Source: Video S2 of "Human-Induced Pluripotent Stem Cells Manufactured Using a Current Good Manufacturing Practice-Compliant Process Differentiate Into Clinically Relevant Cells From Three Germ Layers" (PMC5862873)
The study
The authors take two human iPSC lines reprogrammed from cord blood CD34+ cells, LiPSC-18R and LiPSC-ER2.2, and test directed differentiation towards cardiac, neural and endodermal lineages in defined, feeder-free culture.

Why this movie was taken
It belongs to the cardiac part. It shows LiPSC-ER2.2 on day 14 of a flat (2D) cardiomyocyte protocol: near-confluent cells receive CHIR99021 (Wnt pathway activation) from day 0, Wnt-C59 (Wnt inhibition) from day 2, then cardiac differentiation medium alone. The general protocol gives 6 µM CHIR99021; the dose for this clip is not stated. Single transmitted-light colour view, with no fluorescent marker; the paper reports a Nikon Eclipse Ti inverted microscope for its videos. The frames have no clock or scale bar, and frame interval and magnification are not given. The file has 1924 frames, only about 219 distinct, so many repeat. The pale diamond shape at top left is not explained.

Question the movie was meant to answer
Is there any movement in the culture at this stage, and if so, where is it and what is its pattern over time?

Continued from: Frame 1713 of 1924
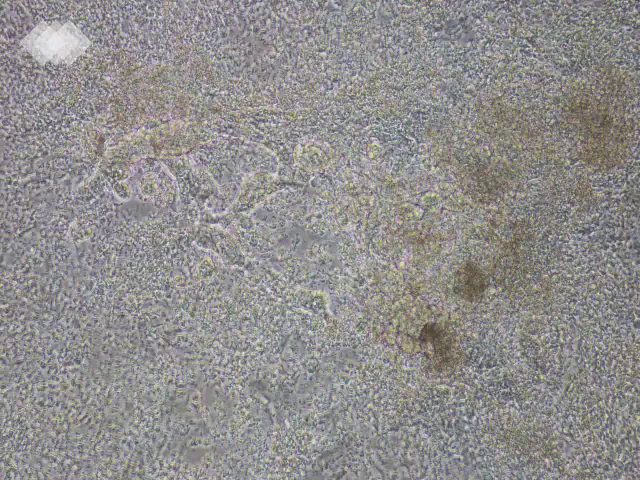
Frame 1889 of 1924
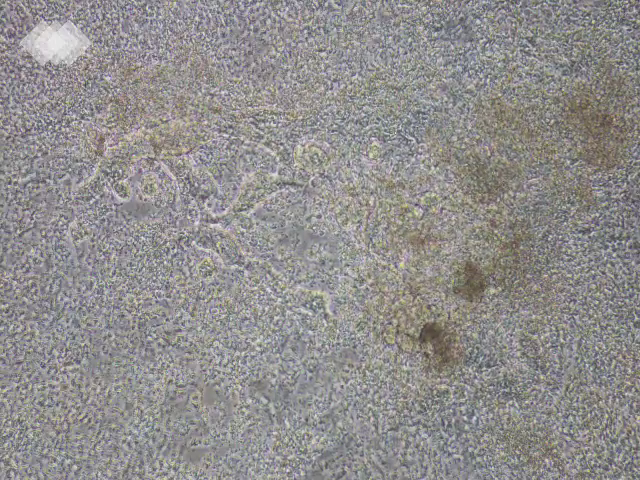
The mound contracts a sixth time, again when the earlier spacing predicts. Its upper and lower lobes converge together, dark creases open between them, both clumps are drawn inward and the rounded body is pulled toward the mound. It holds this shape briefly, then releases all its lobes together, the larger clump's pale notch reopens and the rounded body recoils; the mound rests to the end. Probably one calcium release shortens the coupled group, and calcium clearance then lets stretched tissue recoil.

A crease along the upper lobes fades last, but the lobes themselves return in step, so the crease does not show uneven relaxation.

The folded strand stays slack through this mound beat and for the rest of the interval. Its fifth beat would be due at about the last frames, so its silence does not yet break its rhythm.

The mound's six onsets, about 340 file frames apart, make regular beating of a pacemaker-driven patch the best reading, beside a second patch beating more slowly. The far layer stays still, so there is no sheet-wide beating. Without a marker or clock, the cells' identity and real rates stay inferred or unknown.

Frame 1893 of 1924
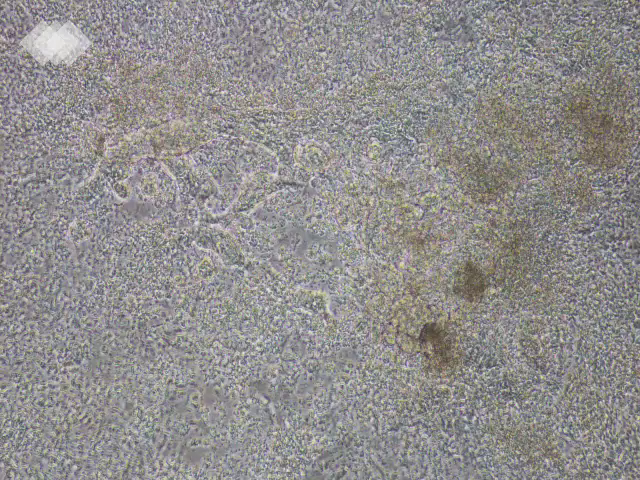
The culture makes no resolvable movement over these four frames, so the mound is still resting after its sixth contraction and the fold has not begun a fifth. The mound's lobes and both clumps keep their resting positions. Calcium is probably low in its cells, with few cross-bridges attached, while pacemaker-like cells begin another slow drift toward threshold. If the spacing between earlier beats holds, the mound's next beat would fall well after the clip ends, so its quiet finish does not count against the rhythm.

The fold is about as far past its fourth onset as its usual interval, so its pacemaker cells may be close to threshold, but the strand, looped ridge and ring-like body keep their places. The strand's lower edge looks crisper and the ring-like body blurs only because grain is redrawn at the same moment across tissue that has never moved.

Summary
The system is a differentiated iPSC layer with two neighbouring patches that behave like immature heart muscle: the thick mound beside the two compact clumps, and the folded strand with its looped ridge. In each, pacemaker-like cells probably depolarise to threshold, gap junctions spread the action potential, calcium release engages actin and myosin, and calcium clearance lets stretched matrix recoil. No molecule or voltage is visible, so this chain is inferred.

The mound contracts six times, reaching half its shortening near frames 85, 429, 757, 1097, 1430 and 1769. Its lobes converge on a still centre, hold, and release together; both clumps are drawn in, the larger further. The fold contracts four times, near frames 225, 661, 1073 and 1485. The strand is drawn toward the ring-like body, the looped ridge moves up to meet it, and the strand's upper edge creases. The rounded body between the sites is pulled toward whichever is contracting.

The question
Yes, there is movement, at two sites, each contracting and relaxing repeatedly. The mound's onsets are 328 to 344 file frames apart and the fold's 412 to 436, so the mound beats about a quarter faster. The mound spends about a sixth of its cycle more than half shortened, and the fold holds somewhat longer per beat. Their phases slip past each other: the fold follows the preceding mound onset by about 140, 230, 315 and then 50 frames. The mound is clearest in frames 73 against 109 and 717 against 777; the fold in 181 against 265 and 1053 against 1085. Each beat displaces tissue across roughly a quarter to a third of the field, about half between them; the rest stays still, so beating is not sheet-wide.

The movie answers location and pattern well. Timing is limited to about nine file frames by repeated images, four fold beats are few, and the real rates are unknown without a clock.

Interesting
First, two patches in one almost continuous layer keep separate rhythms although each visibly tugs on the other. In spontaneously beating sheets of purified iPSC cardiomyocytes, one excitation crosses the whole sheet (PMC7511828), and such cells often lack robust electrical coupling (PMC13271624). Non-muscle cells or too few gap junctions between the patches may carry force but not current. I am confident that the rhythms differ, not why. Voltage or calcium imaging of both patches, then staining for cardiac troponin T and connexin 43, would test it.

Second, in all four fold beats the looped ridge moves slightly before the strand, both in shortening and in release. Excitation may start near the loop, or the loop may simply carry less load. The lead is about one distinct image, so confidence is low. High-speed uncompressed video with voltage imaging would decide.

Third, both clumps follow the mound, the smaller less far. They could be contractile tissue or dead cells carried passively. Confidence is high for the movement and low for its cause. A viability dye and troponin staining would separate these.

